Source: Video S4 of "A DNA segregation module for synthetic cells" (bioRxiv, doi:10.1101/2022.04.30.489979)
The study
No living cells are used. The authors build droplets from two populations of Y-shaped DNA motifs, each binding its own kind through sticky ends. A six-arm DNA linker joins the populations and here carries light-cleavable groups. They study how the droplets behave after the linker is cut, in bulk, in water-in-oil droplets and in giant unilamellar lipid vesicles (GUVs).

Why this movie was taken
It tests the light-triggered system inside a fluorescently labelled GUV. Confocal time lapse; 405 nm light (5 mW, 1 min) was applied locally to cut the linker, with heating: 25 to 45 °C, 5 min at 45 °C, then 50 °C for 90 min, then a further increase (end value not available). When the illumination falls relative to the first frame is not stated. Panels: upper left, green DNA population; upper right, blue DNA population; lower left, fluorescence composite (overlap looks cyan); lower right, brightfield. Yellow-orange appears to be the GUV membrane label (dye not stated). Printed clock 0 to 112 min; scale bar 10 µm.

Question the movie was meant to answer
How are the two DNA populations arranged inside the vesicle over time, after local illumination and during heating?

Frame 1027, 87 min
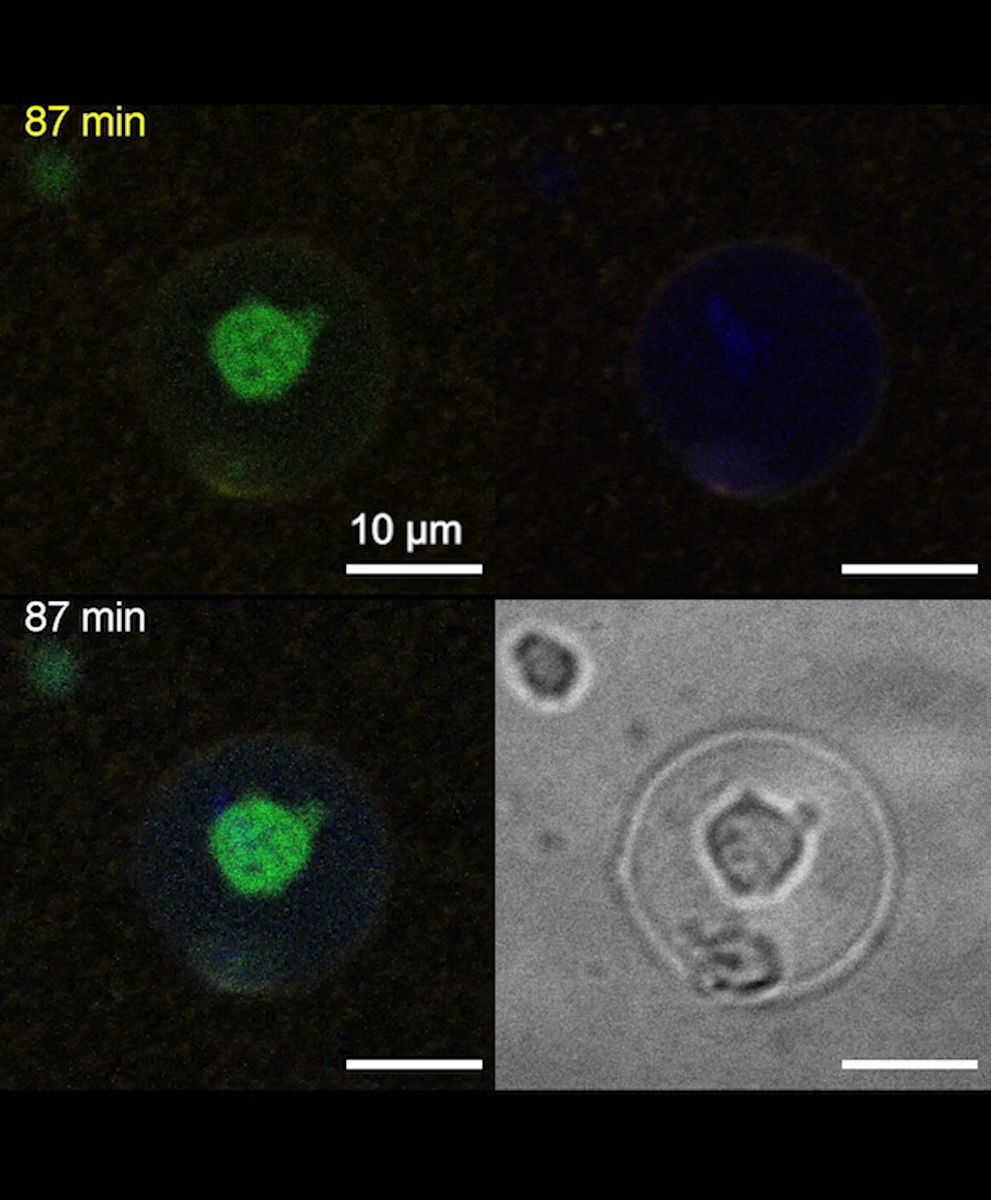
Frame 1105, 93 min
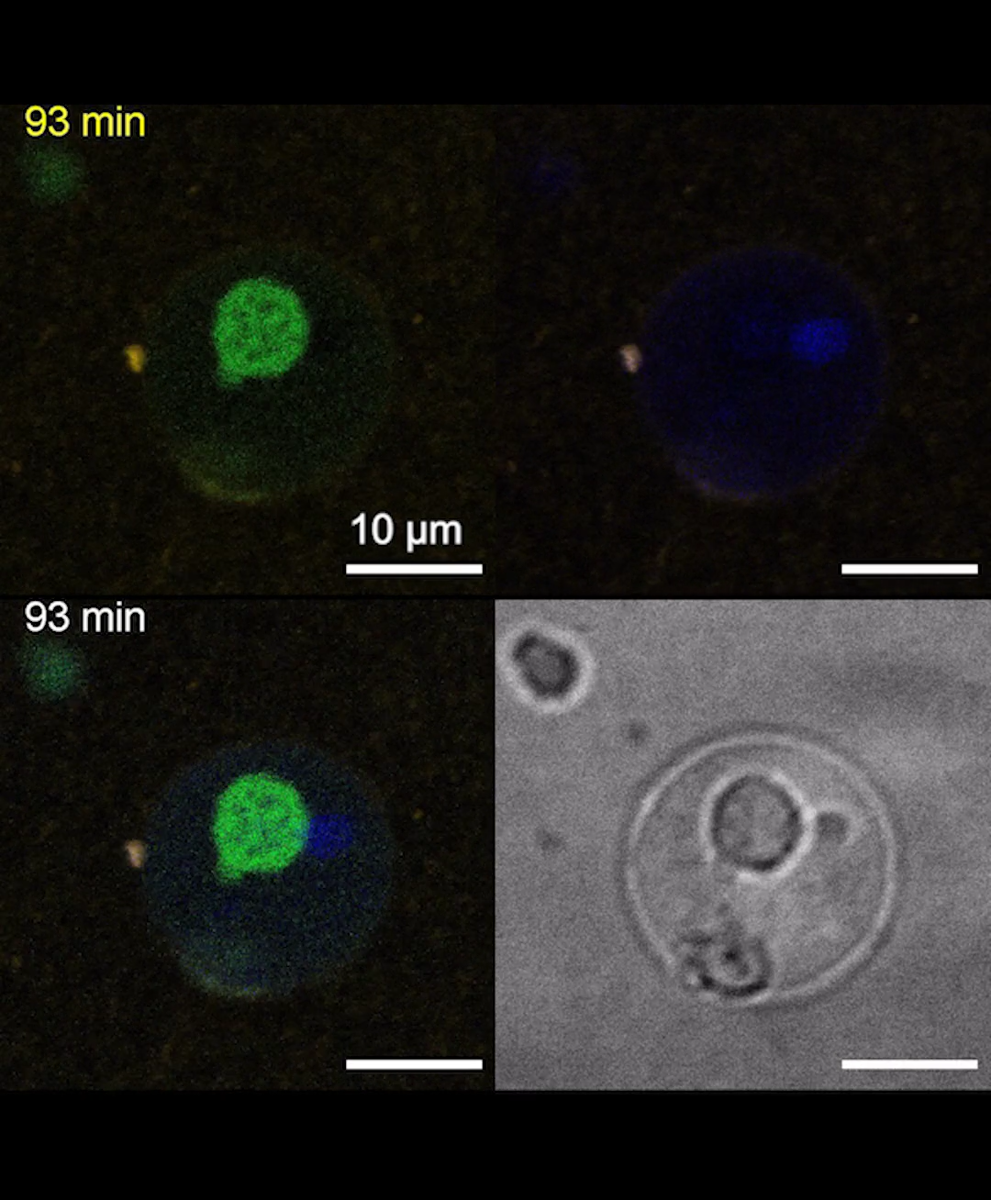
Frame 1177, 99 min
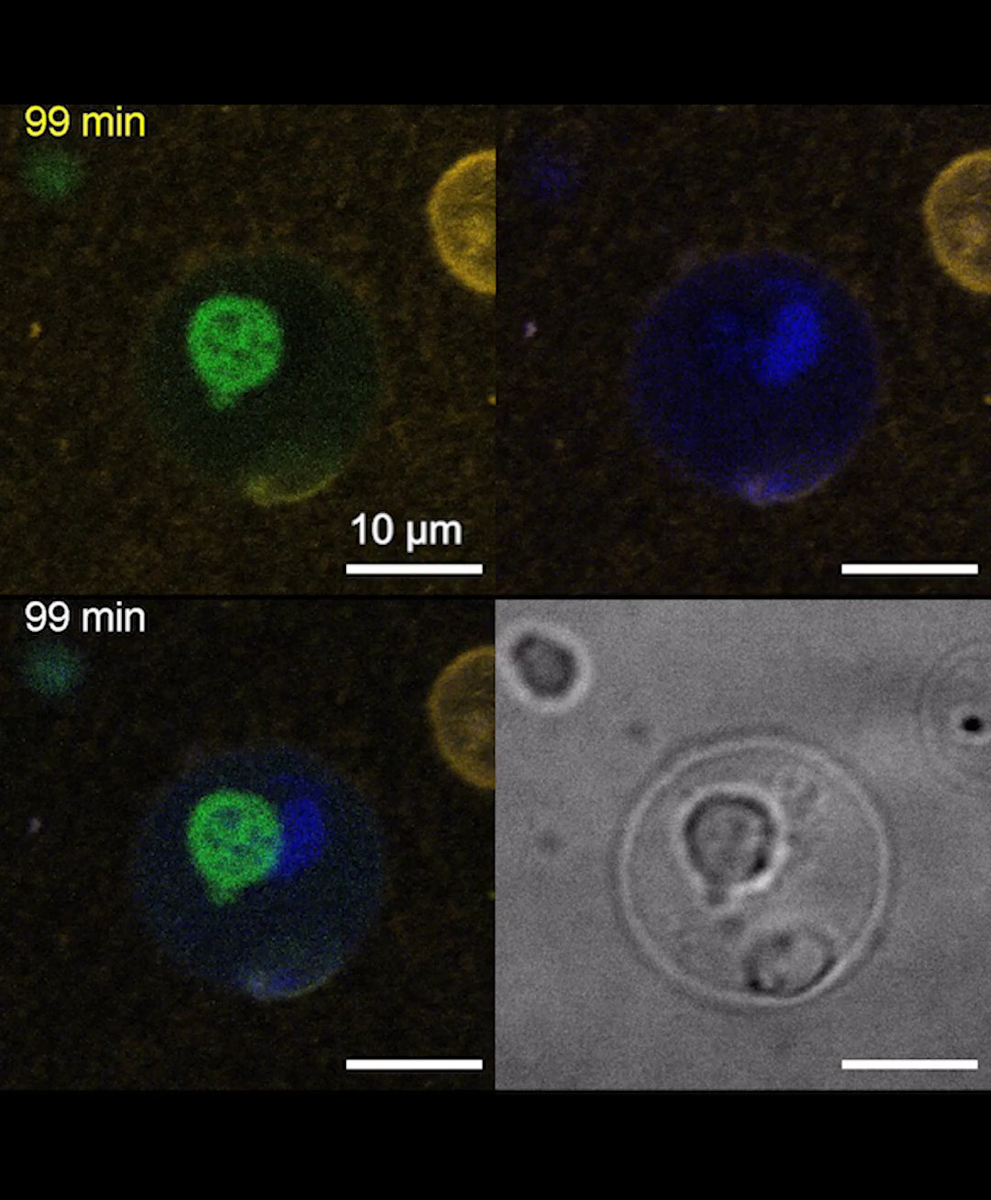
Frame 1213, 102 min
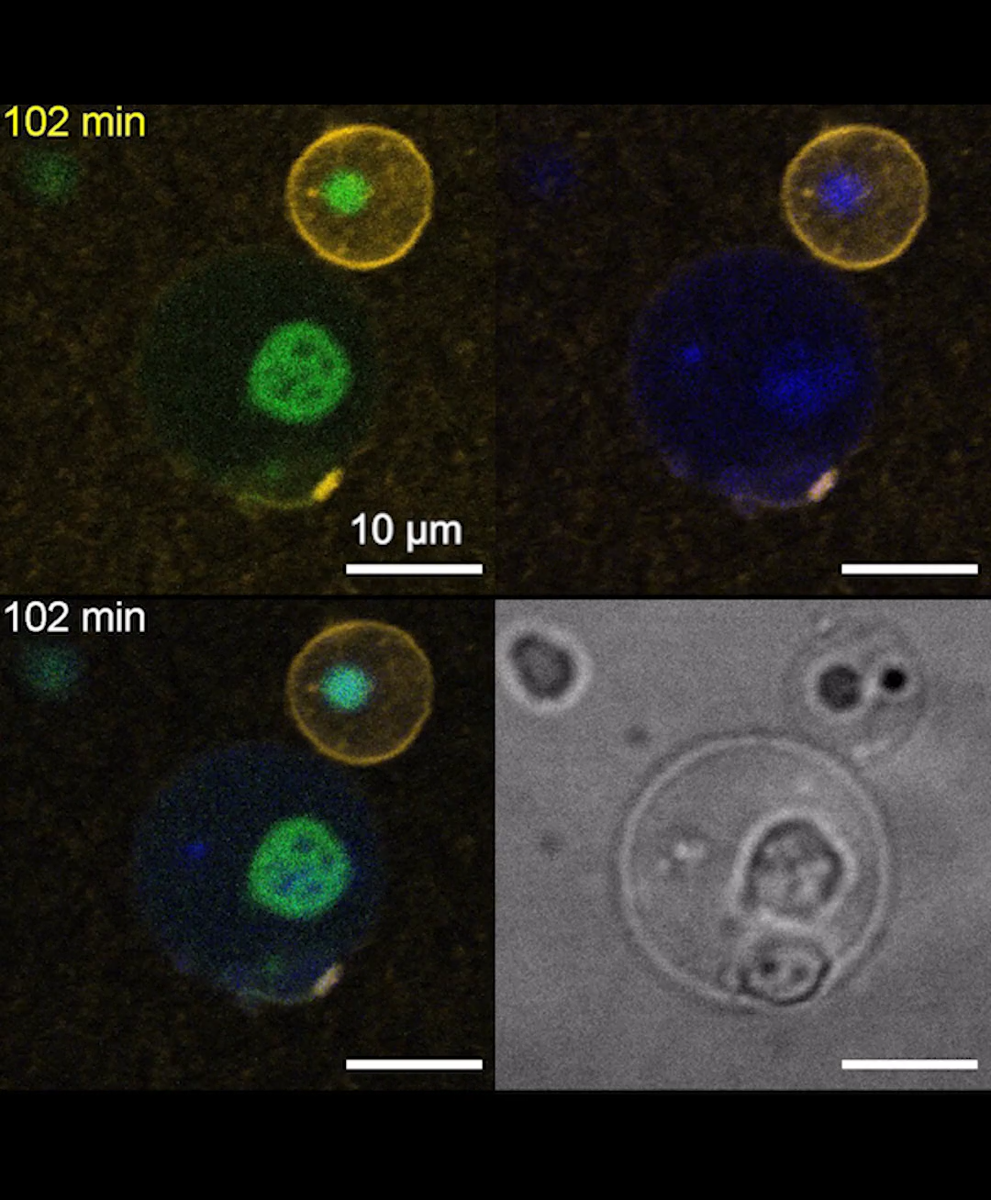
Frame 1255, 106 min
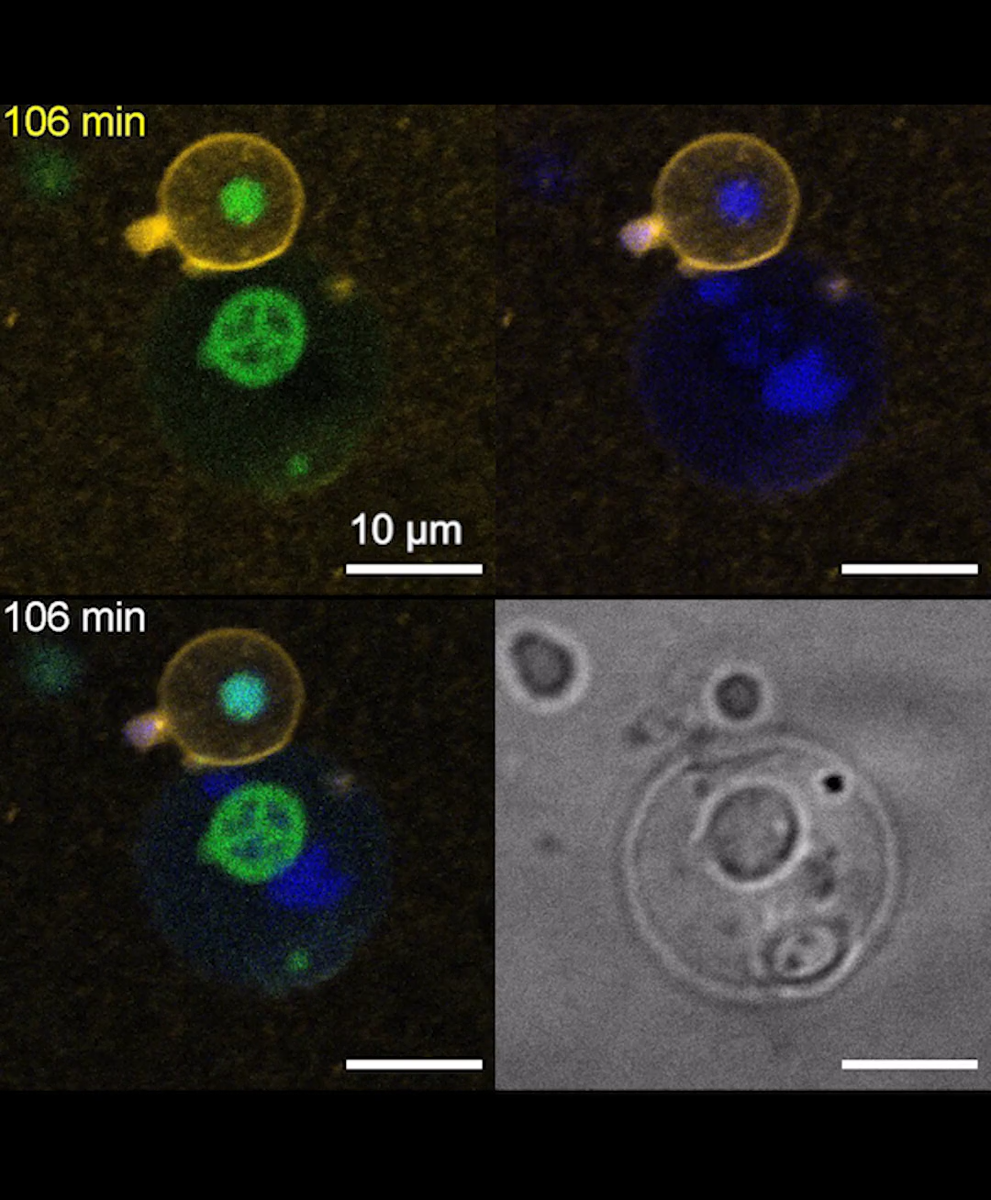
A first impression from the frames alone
The second population gathers into a dense lobe late in heating instead of dissolving further. Seen: around 60-67 min the second population is a weak haze, a thin cloud and faint patches. By 93 min it is a lobe about 4 µm across, and by 105-112 min a bright mass about 8 by 5 µm that stands out from the surrounding haze much more than before. The detection jump at 98 min raises lobe and haze together, so it cannot by itself raise their contrast. Known: heating should weaken sticky ends and favour dissolution. If heating began at clock 0, the gathering falls at the end of the 50 °C hold and during the further increase. Inference: heat may free motifs still held by residual linker or trapped in the core, so they condense with their own kind. The sample may instead have cooled, or scattered patches may have merged or turned into focus.

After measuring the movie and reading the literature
Dispersed DNA gathers into a late second droplet
In both filmed vesicles where light cut the link between two kinds of DNA, one kind first spread out and later collected into its own dense lump, which the paper's own figures already show as the two kinds separating.

No z-stack, temperature log or bleaching control exists, so condensed volume and cause stay untested. What is seen: in 2 of 2 illuminated vesicles filmed, blue DNA that had dispersed later gathers into its own condensate; in only 1 of 2 (Video S3) was it first completely dispersed.

In Video S4 one droplet holds both populations. After cutting and warming, blue leaves: core relative to lumen falls from about 11 to 1.2 by 80 min. Outside the core, the brightest blue stays near 2.8 times the haze at 28-70 min, then reaches 3.7, 4.8 and finally 7.0. Several patches become one piece of about 27 µm². The detection step at 97 min is not the cause, because contrast rose before it. The lobe leaves the plane near 97 min, so the trend at 75-97 min alone is weak (rho 0.25, p 0.09), but growth after 98 min is clear (rho 0.81).

Haze falls as the lobe grows while an outside body does not, which suggests haze feeds the lobe. Two results weaken this. Haze was drifting down before any lobe, and the outside body had faded faster than haze earlier, so it is an imperfect reference. Merging and turning into focus therefore remain a serious rival.

The first reader's reasons fare unevenly. Cooling is contradicted by the stated settings, 50 °C then 55 °C to the end. Release from the core is unsupported as main source: core blue rises from about 21 to 31 while the lobe appears. Heating may speed the process, as the authors report segregation at 55 °C, but gathering began during the 50 °C hold.

Video S3 is the cleaner case. Haze is uniform for about half an hour, specks appear at 38-39 min and fuse, within the 45 °C hold. Haze loses 40% while an outside reference loses 19%. That vesicle had shrunk about 11% in volume by then, so deflation may help; S4 shrank only about 4%. The one uncut neighbour stayed mixed at 55 °C. Bulk and water-in-oil movies demix in place by eye, though bulk brightness dips and recovers, so a haze stage there is not excluded.

The paper pictures this in Fig. S13 and Fig. 4b,c and calls it segregation. Fig. S12, an enzyme-cut vesicle, is already separated after 30 min at 50 °C, against a general delay. The nearest other paper opened, PMC10907372, describes loss and regrowth of DNA droplets by strand displacement. What remains is an unremarked order of events in one or two vesicles: real, but mostly expected.

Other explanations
1. Merging or turning of already condensed material into the plane, as the whole explanation: 20%. For: merging and focus swings are visible, patches never vanish in S4, and the pre-step trend is weak. Against: haze falls as the lobe grows while the outside body does not; S3 starts from no visible condensate.
2. Cooling: 3%. The stated profile goes from 50 to 55 °C and stays; Fig. S13 labels agree. These are settings, not a sample log.
3. Gain, display or bleaching artefact: 4%. Contrast rises before the step; bleaching is imperfectly controlled.
4. Release from the green core (first reader): not the main source, 10%. Core blue falls until about 80 min (44 to about 20.6), then RISES to 30.9 by 94-97 min before the step, when the lobe grows. Out-of-focus lobe light may add to it.
5. Deflation concentrating DNA and salt: contributor, 20%, compatible with the best explanation. S3 diameter 236 px (13 min), 227 (39), 189 (104), so about -11% volume at onset. S4 radius 130.0 to 128.2 px from 28-40 to 104-113 min, about -4% volume.

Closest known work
Source preprint, Fig. S13 and Fig. 4b,c (opened): nearest; pictures the same events as segregation. Left as new: only the order and timing (disperse, then gather at fixed set temperature) and its measurement.
PMC10907372 (opened, passages): nearest other paper; DNA nanostar droplets dissolve and regrow, with a distinction between phase-boundary dissolution and a transient loss followed by coarsening. Differs: strand displacement at 27 °C, no linker cut, no vesicle.
PMC12887606 (opened, passages): ribozyme cutting of a linker segregates RNA droplets; no delayed re-condensation in the passages read.
Abstracts only: PMC8252472 (evaporation raises osmolarity around GUVs); PMC10044877 and PMC12928539 (sticky-end design, phase temperature and fluidity).

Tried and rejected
Display step as cause (contrast rises before it). Cooling (stated profile and labels). Core as main source (core blue rises while the lobe grows). Outside body as a strict bleaching control in S4 (it halves before 70 min, faster than haze). S3 mass balance: late in the movie the reference falls faster than haze, and up to 2.7% of panel pixels saturate at 52-78 min, so condensate/haze (2.1 to about 4.8) is a lower bound there. Early S4 condensate areas (0-25 min) include the mixed core's edge and were not used. Searches for heat-induced condensation of sticky-end DNA gave no match.

